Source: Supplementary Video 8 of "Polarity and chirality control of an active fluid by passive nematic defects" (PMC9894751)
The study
The authors rebuild a cell-free system from purified proteins. Kinesin motors attached to a fluid supported lipid bilayer propel short, stabilised microtubules, using ATP. Short actin filaments (about 0.8 µm), with methylcellulose as depletant, settle on top as a thin passive nematic, a layer in which neighbouring filaments share a local orientation. This layer contains point defects, where the orientation is undefined. The authors ask how the passive layer and the motor-driven microtubules interact.

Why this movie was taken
It follows microtubules in one region of an actin layer containing several defects. Actin (Alexa Fluor 488 phalloidin) is grey; microtubules (Alexa 647) are cyan. There are no cells. Single panel, TIRF microscopy, room temperature. The clock runs from 00:00 to 03:10; the caption says time is in minutes, so it is read here as min:s, about 10 s per frame over 20 frames. Scale bar 50 µm. The microtubule density of this movie is not stated.

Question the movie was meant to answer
What paths and directions do the gliding microtubules take through this region, and how do these relate to the local actin orientation and its defects?

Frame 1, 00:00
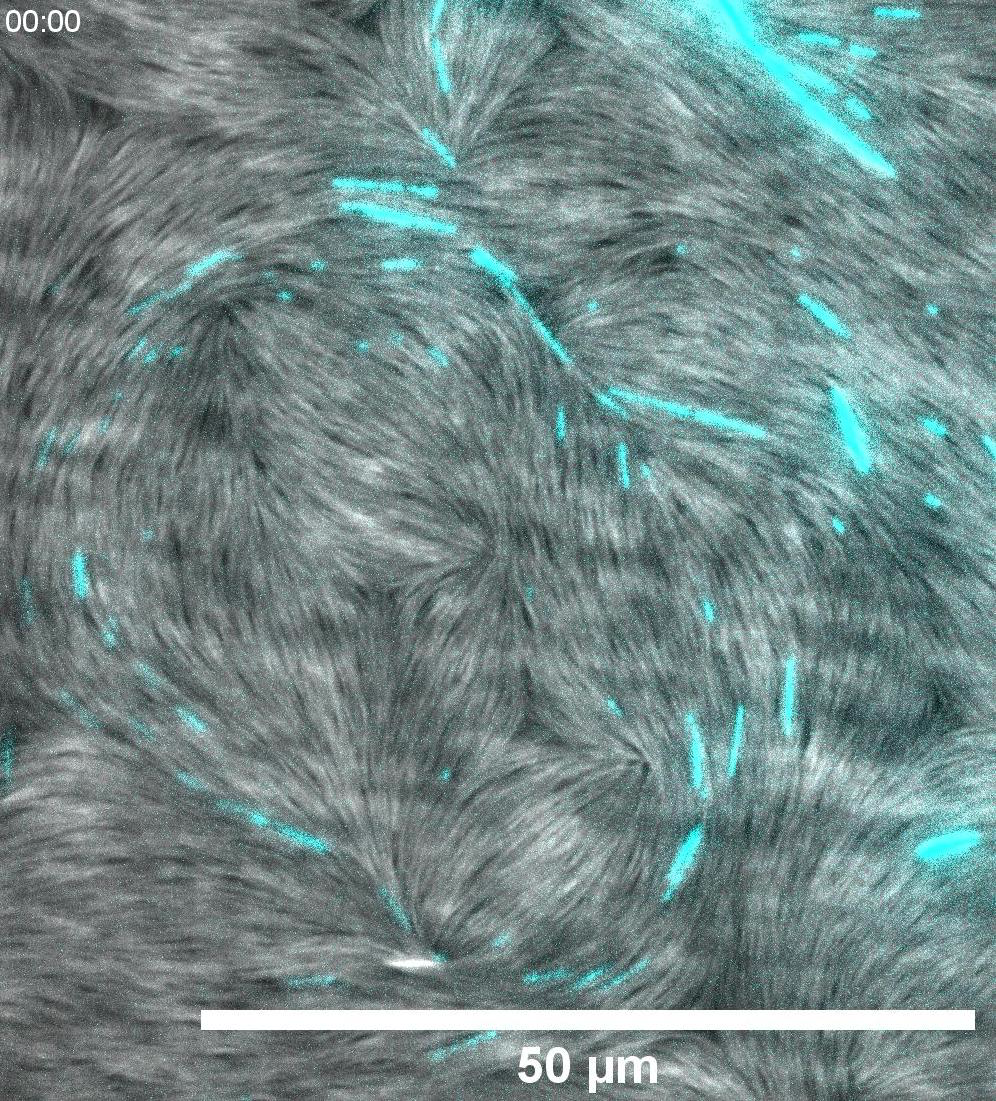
Kinesins anchored in the fluid bilayer hydrolyse ATP and step toward microtubule plus ends, so each free microtubule is pushed along its own axis with its minus end leading. Because the anchors can slide in the lipid, part of each step is lost as motor slip. Methylcellulose crowds both polymers onto the membrane. The short actin filaments have no motor of their own; they align by packing and resist bending and splay of their shared orientation. That orientation is apolar: it could offer a microtubule an axis, but not a choice between the two ways along it. The movie tests whether this passive order steers the gliding microtubules, and what happens at defects.

At the start the actin is already well ordered, with smooth bends interrupted by several points where filaments converge or fan out, some resembling comet-shaped +1/2 defects. Most elongated microtubules already lie parallel to nearby actin. They trace a curved chain around the left of the defect group and another down its right side, while the centre is nearly empty. The thick, bright ones are probably bundles gathered by depletion. Alignment could mean actin guides microtubules, or that earlier microtubule traffic combed the actin; one frame cannot separate these, nor show travel direction.

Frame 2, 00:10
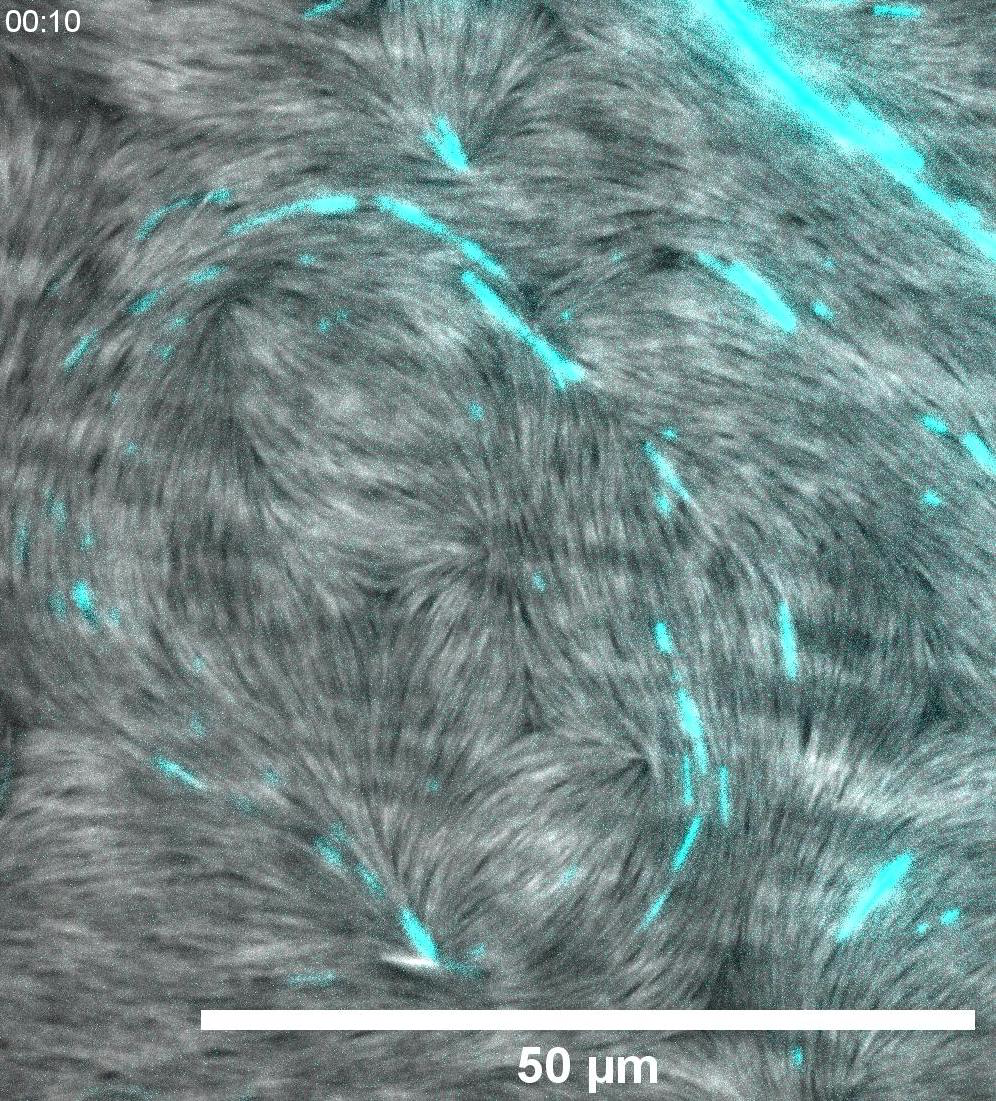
Kinesin is driving fast gliding while the actin field largely keeps its shape. The clearest case is the large bundle beyond the defect group: its lower end advances by at least 8 µm in 10 s and stays along the oblique actin orientation. At lower right, what is probably the same bright bundle moves about 6 µm and turns with the curving actin. This suggests that actin's resistance to being pushed aside bends the microtubule's path, since the motors supply thrust but no preferred axis.

Elsewhere microtubules still occupy the arch and right flank, but steps this long relative to their spacing leave individual identities and directions uncertain. A bright microtubule low on the right flank has moved by about 1 µm or less, so it may be short of productive motors or held by the actin. Below the arch the actin orientation divides, and overlapping microtubules there form a fork, so this may be where routes separate. The main defects persist. Just past the fork the actin is no brighter than its ordinary speckle elsewhere, so nothing yet shows that passing microtubules compact it.

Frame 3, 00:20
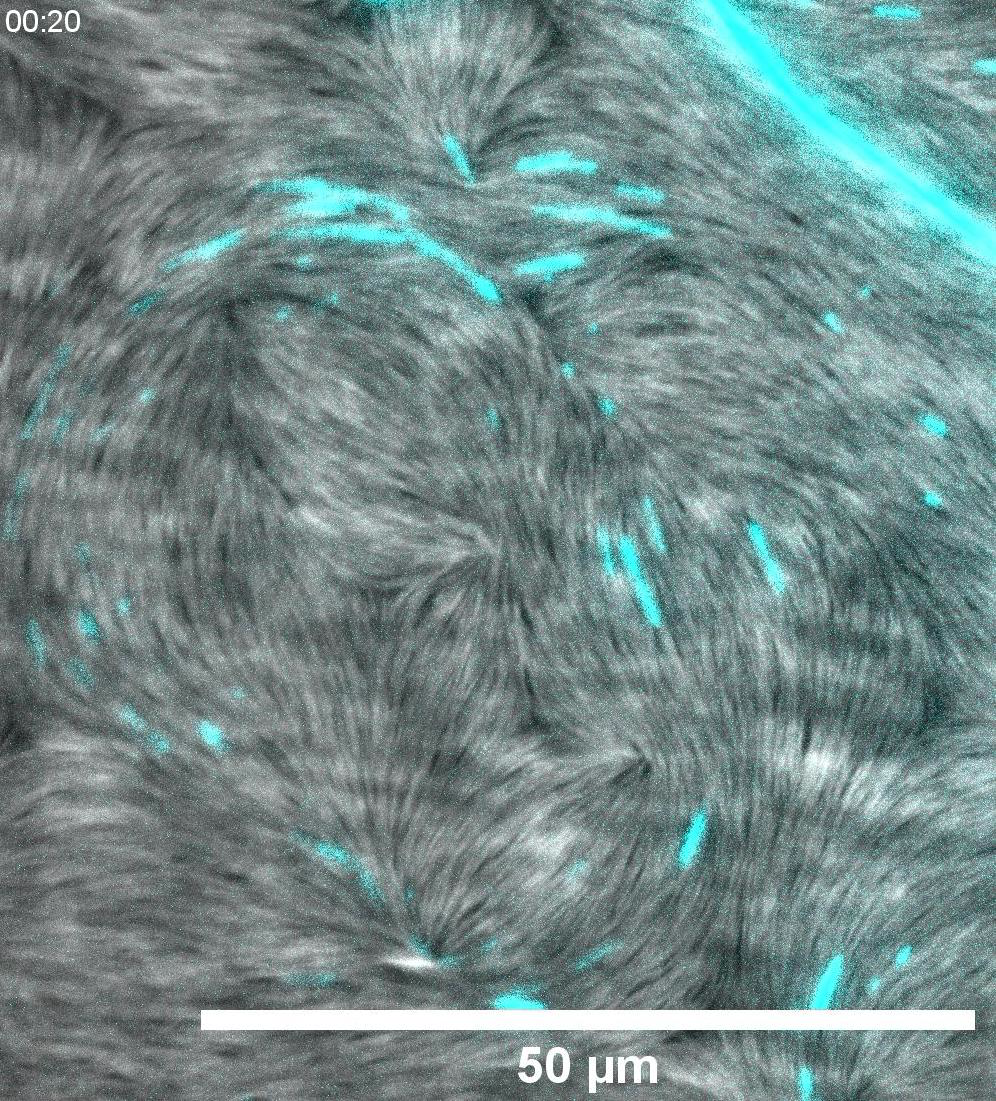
Kinesin keeps the microtubules gliding while actin sets their axis. In the clearest track, the bright bundle at lower right advances another 6 µm or so, about 0.6 µm/s and within the range known for kinesin, and steepens as the actin along its route curves. Its heading changes with no change in drive, which supports steering by the actin's elastic resistance to being crossed.

Beyond the arch, microtubules now lie along the outer actin branch, while others lie along the inner branch down the right flank, so both arms of the fork carry traffic. Along the arch and right flank together, the microtubule pattern matches that of 10 s earlier when slid about 12 µm up the flank and over the arch, and hardly matches a slide the other way. Inner traffic therefore probably climbs; the outer branch need not share that direction.

Much of the lower flank has emptied, except for one bright microtubule that has stayed put since the start. A few short ones toward the right edge are also immobile, probably lacking productive motors, and show that the layer is not drifting. The defects persist. Actin just past the fork stays about as bright with no microtubule on it, which gives no support to compaction by traffic there.

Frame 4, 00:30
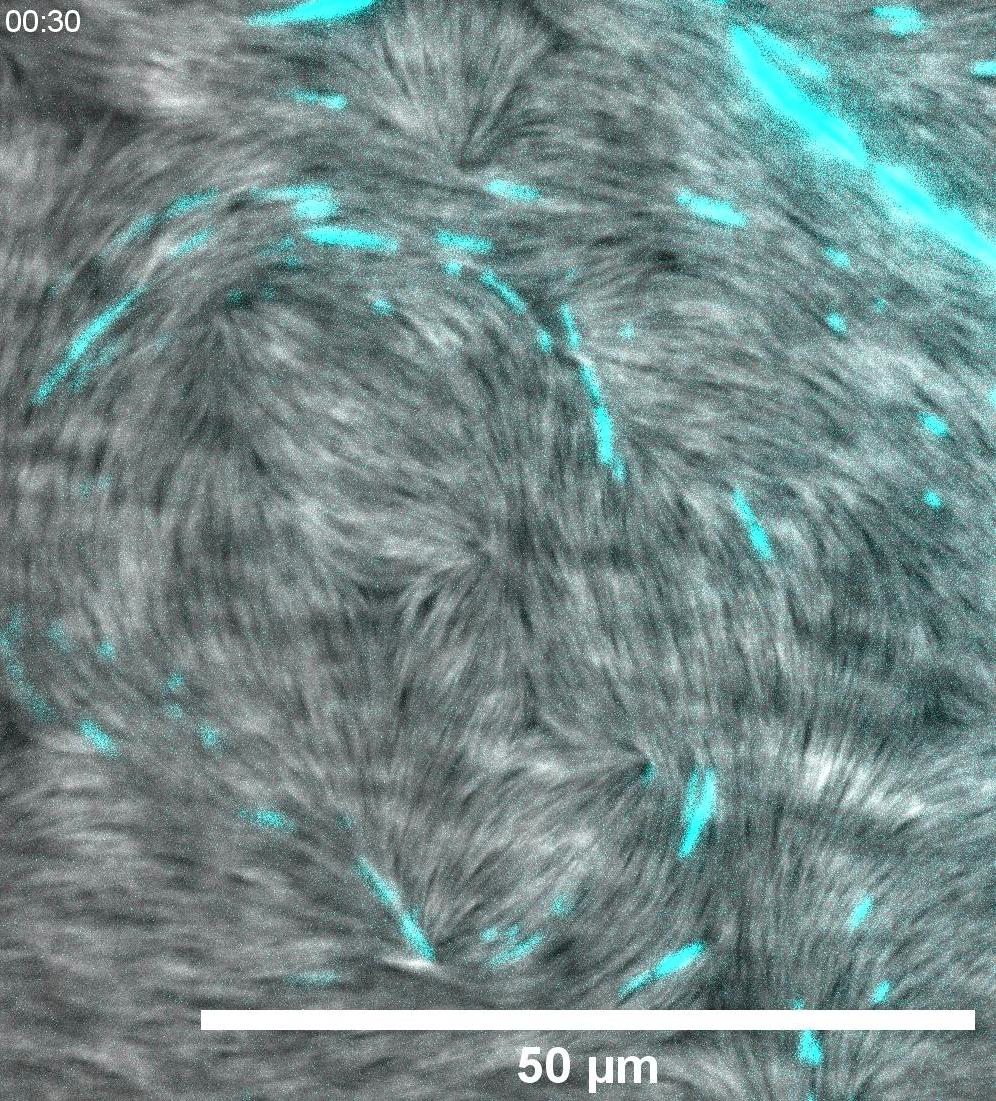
Kinesin keeps the microtubules moving while the actin layer holds its pattern, so the paths recur even as their occupants change. At the fork, a nearly continuous chain now follows the inner actin branch, curving from the arch onto the right flank, while the outer branch has thinned out. The group lower on that flank has vanished. The chain lies about 9 µm farther up than that group did, which fits the climbing direction of the previous interval, although microtubules descending from the arch are not excluded.

Beyond the arch, the large bundle's trailing end has entered the field, supporting continued travel in the direction seen earlier. It is now divided by a narrow waist, so what looked like one bundle is probably two following each other in the same lane; members sliding apart would look similar.

Near the lower-left defect, a microtubule now lies along converging actin with its tip at the core, probably the one seen approaching a frame ago. The core persists so far. A small bright actin streak sits between microtubule ends at the fork, which could be brief local compaction by traffic.

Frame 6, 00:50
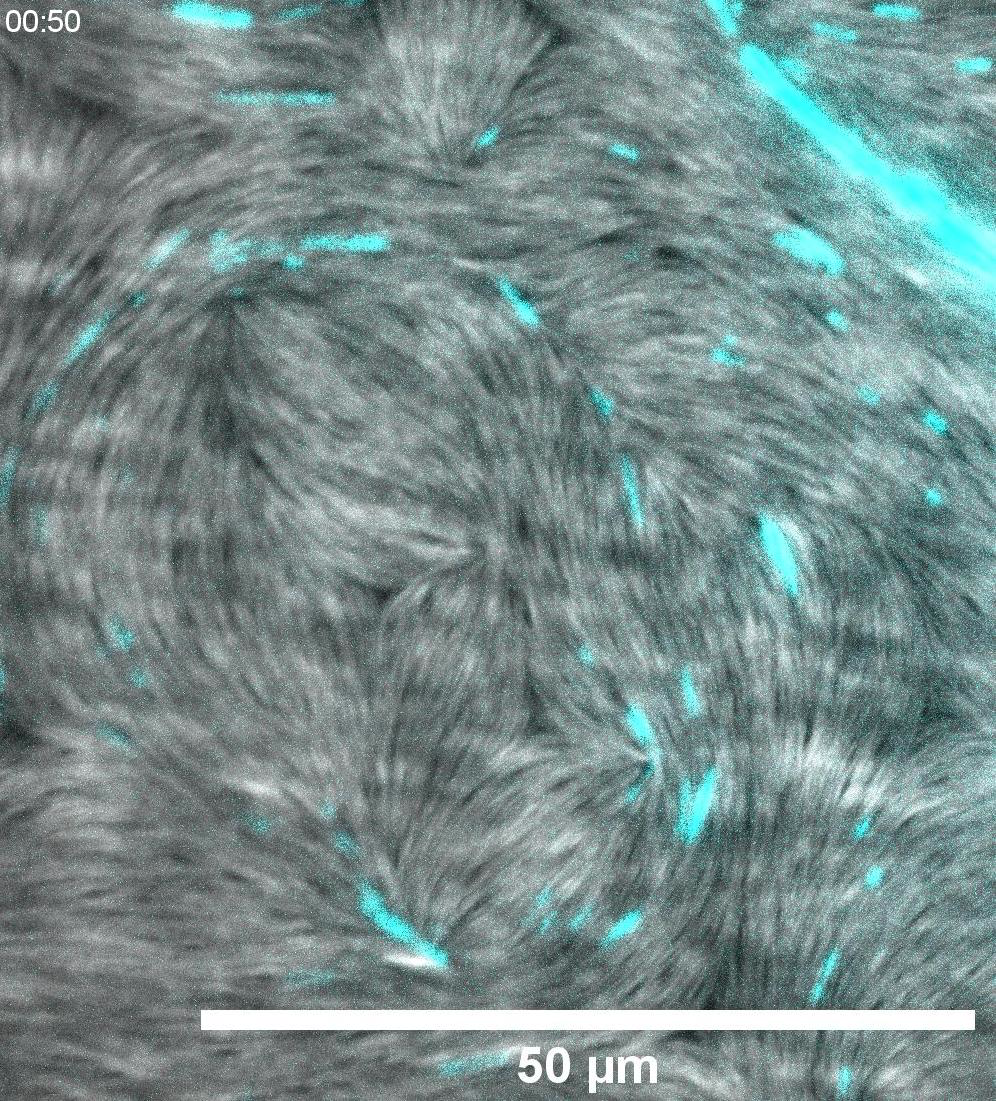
Actin keeps steering new kinesin-driven microtubules along the same routes. At the lower-left core, the microtubule whose tip had reached it has probably slid past and joined the actin curving toward the right flank, and a brighter one now occupies the same approach. The core therefore redirects traffic rather than trapping it. A bright actin streak at this core has been present since the start, so filaments there are probably stably bundled; it was already bright at 00:00 with no microtubule on it, so it does not need one beside it.

The lower right flank has refilled, with microtubules lying around the head of the comet-shaped defect, along the bent actin. Among them, one bright microtubule low on the flank has moved by only about 2 µm in 50 s while its neighbours came and went, so it is nearly stalled in a lane others use. The centre stays nearly empty and the main defects persist.

Beyond the arch, one bundle end advanced 7–8 µm in 10 s while more bright microtubules followed, which supports a train of bundles sharing one lane. Elsewhere individual identities remain uncertain.

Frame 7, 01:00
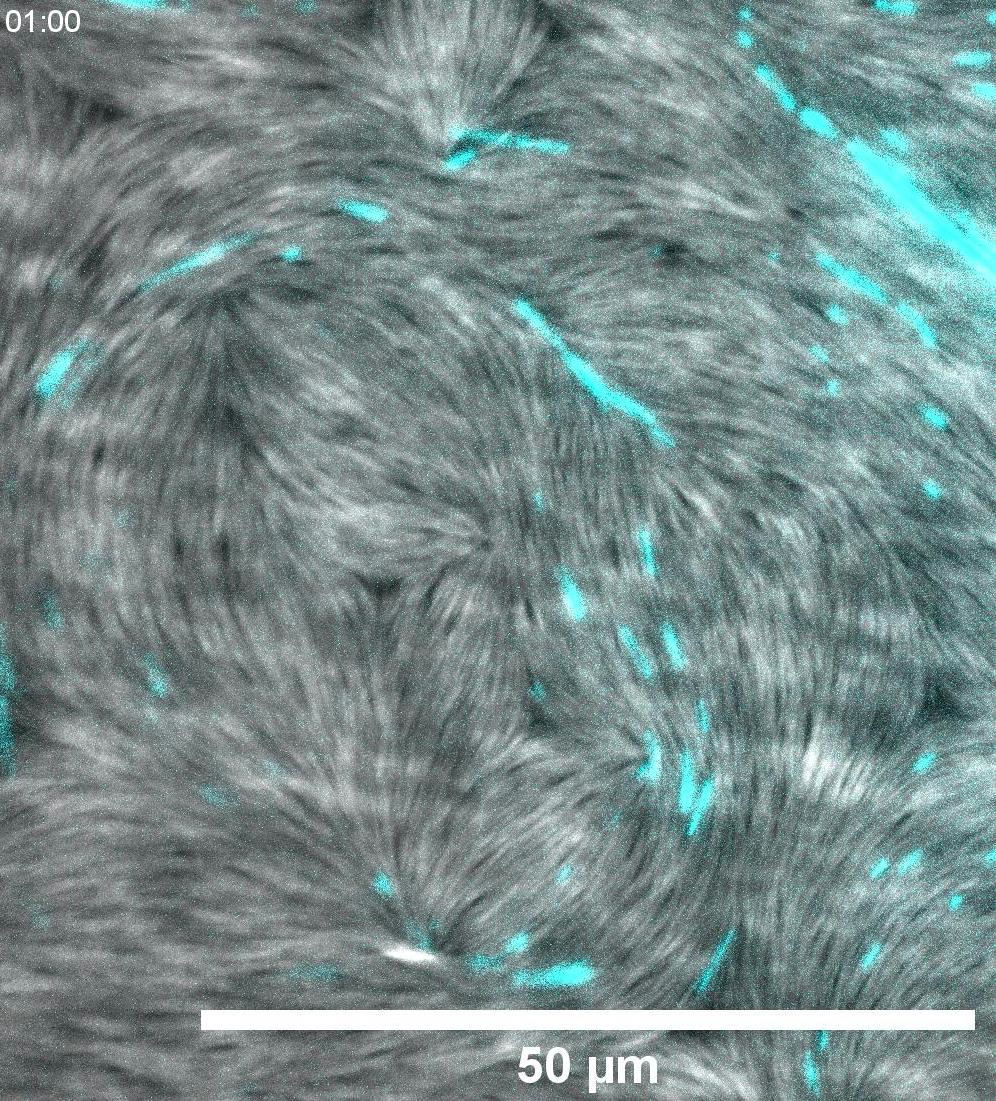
Kinesin-driven microtubules keep gliding along actin lanes. At the fork they now form a long, nearly continuous chain, about 14 µm, along the seam between the two actin branches. Its lower end bends toward the outer branch, so the seam itself may be a track. The chain probably climbed: over the last 10 s the pattern around the defect group is best matched by a slide of about 11 µm up the flank and over the arch, with no match in reverse. Below it, the right flank holds several short, parallel microtubules side by side, so the nematic guides orientation without confining traffic to one lane.

Near the comet-shaped defect, a microtubule is bent around the core. The bright one at the lower-left core has left, and a match about 12 µm beyond the core fits passage in the same sense as the climbing traffic. The bright actin streak persists without it, supporting stable bundling. At the upper fan, two microtubules overlap at the core.

Beyond the arch, the thick bundle's trailing end probably advanced about 9 µm, with smaller microtubules following. The main defects survive this traffic.

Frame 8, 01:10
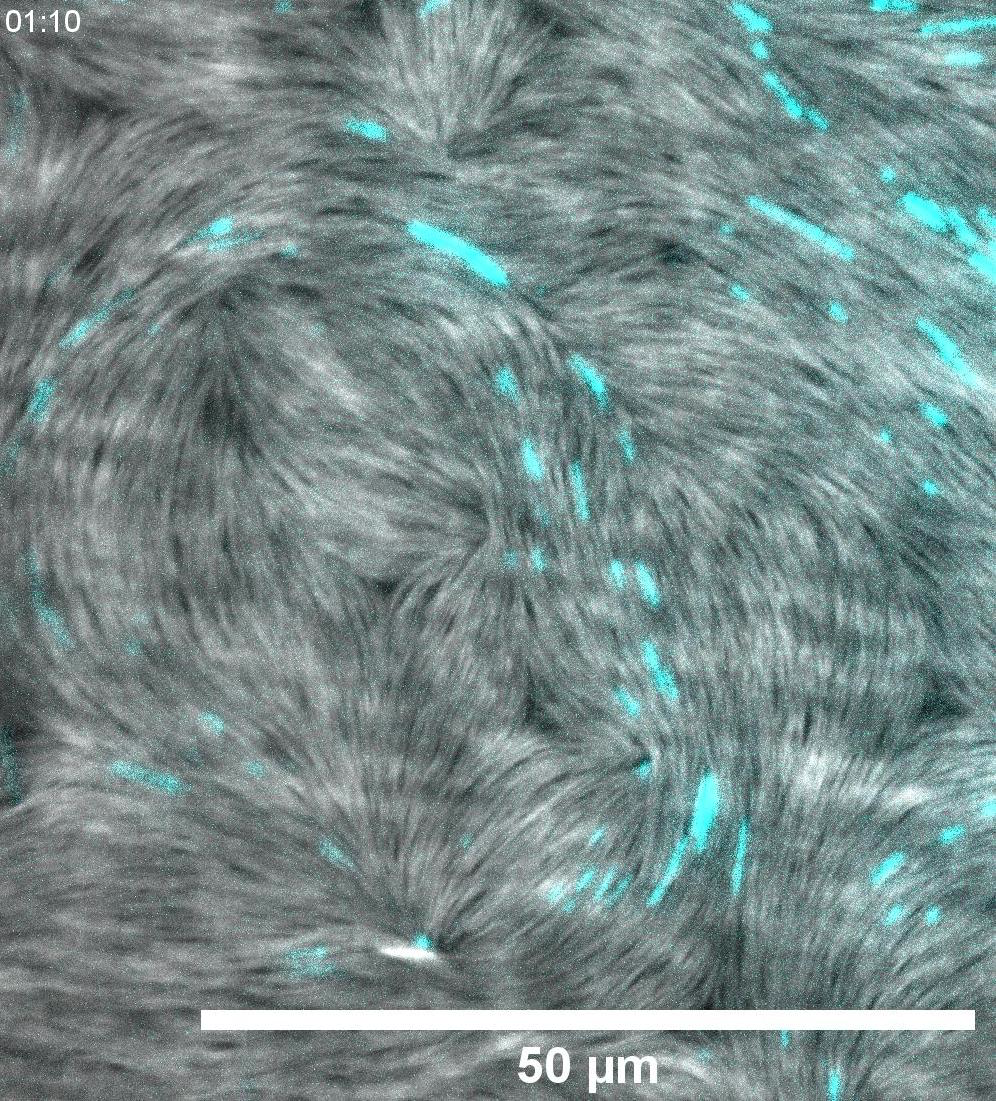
Kinesin drove the 14 µm chain off the fork within 10 s, and the actin now holds a bright bundle about 7 µm long just ahead, on the arch. No comparable bundle lay within reach farther back along the arch, so it probably climbed from the chain: its leading end would have moved about 9 µm, or 0.9 µm/s. The shortening could mean that depletion drew overlapping members together while others lagged, as the short microtubules below suggest. Matches farther around the arch, 8–9 µm apart, fit the same direction but remain tentative. If so, traffic climbs the right flank and the fork acts as a merge. Apolar actin alone supplies no such direction.

The two overlapping microtubules have left the upper fan, so that core did not trap them. Several short microtubules now lie side by side below the comet-shaped defect, following its bent actin. The lower-left bright actin streak and main defects persist, as do immobile microtubules near the outer lane.

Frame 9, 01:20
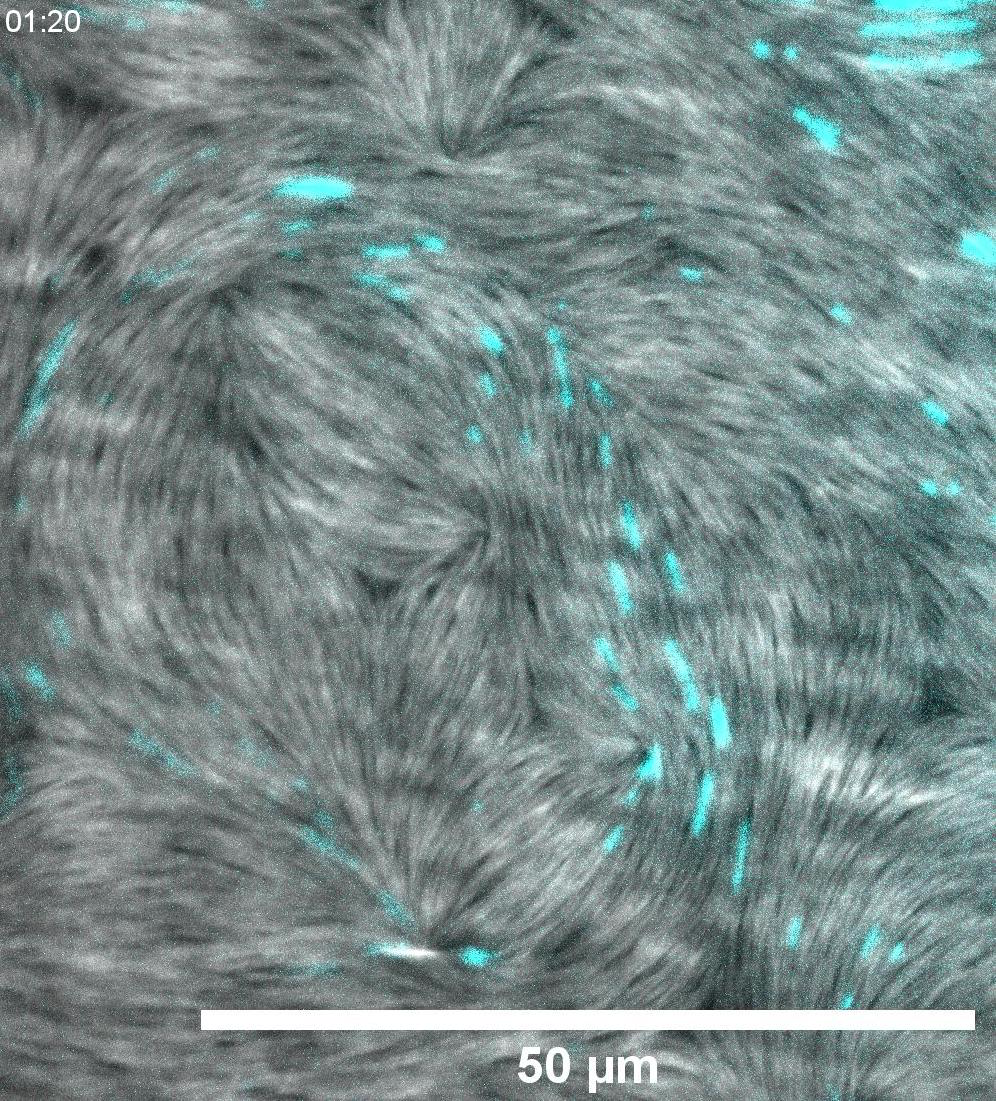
The bundle on the arch now shows which way traffic goes: kinesin carried it another 9-10 µm, about 1 µm/s, onward over the crest, swinging its heading by about 30° along the curved actin. This strengthens the earlier reading that the right flank is climbed and feeds the arch. The bundle has shortened from about 7 to 5 µm without becoming brighter along its length, and its total signal has nearly halved. Members dropping out now explain this at least as well as greater overlap, though dimmer illumination toward the left may add to the loss.

Smaller microtubules now occupy the arch behind it, and positions farther down the flank fit the same upward shift of 8-10 µm. The parallel microtubules below the comet-shaped defect are gone and others line its head, as expected if they rounded it onto the flank. Individual matches remain tentative. Actin supplies the bends; the shared direction must come from elsewhere, perhaps from polarity sorting among microtubules or from where they entered.

One microtubule low on the flank stayed put, probably lacking productive motors or held by the actin, yet still lies along it. The main defects and the lower-left actin streak persist.

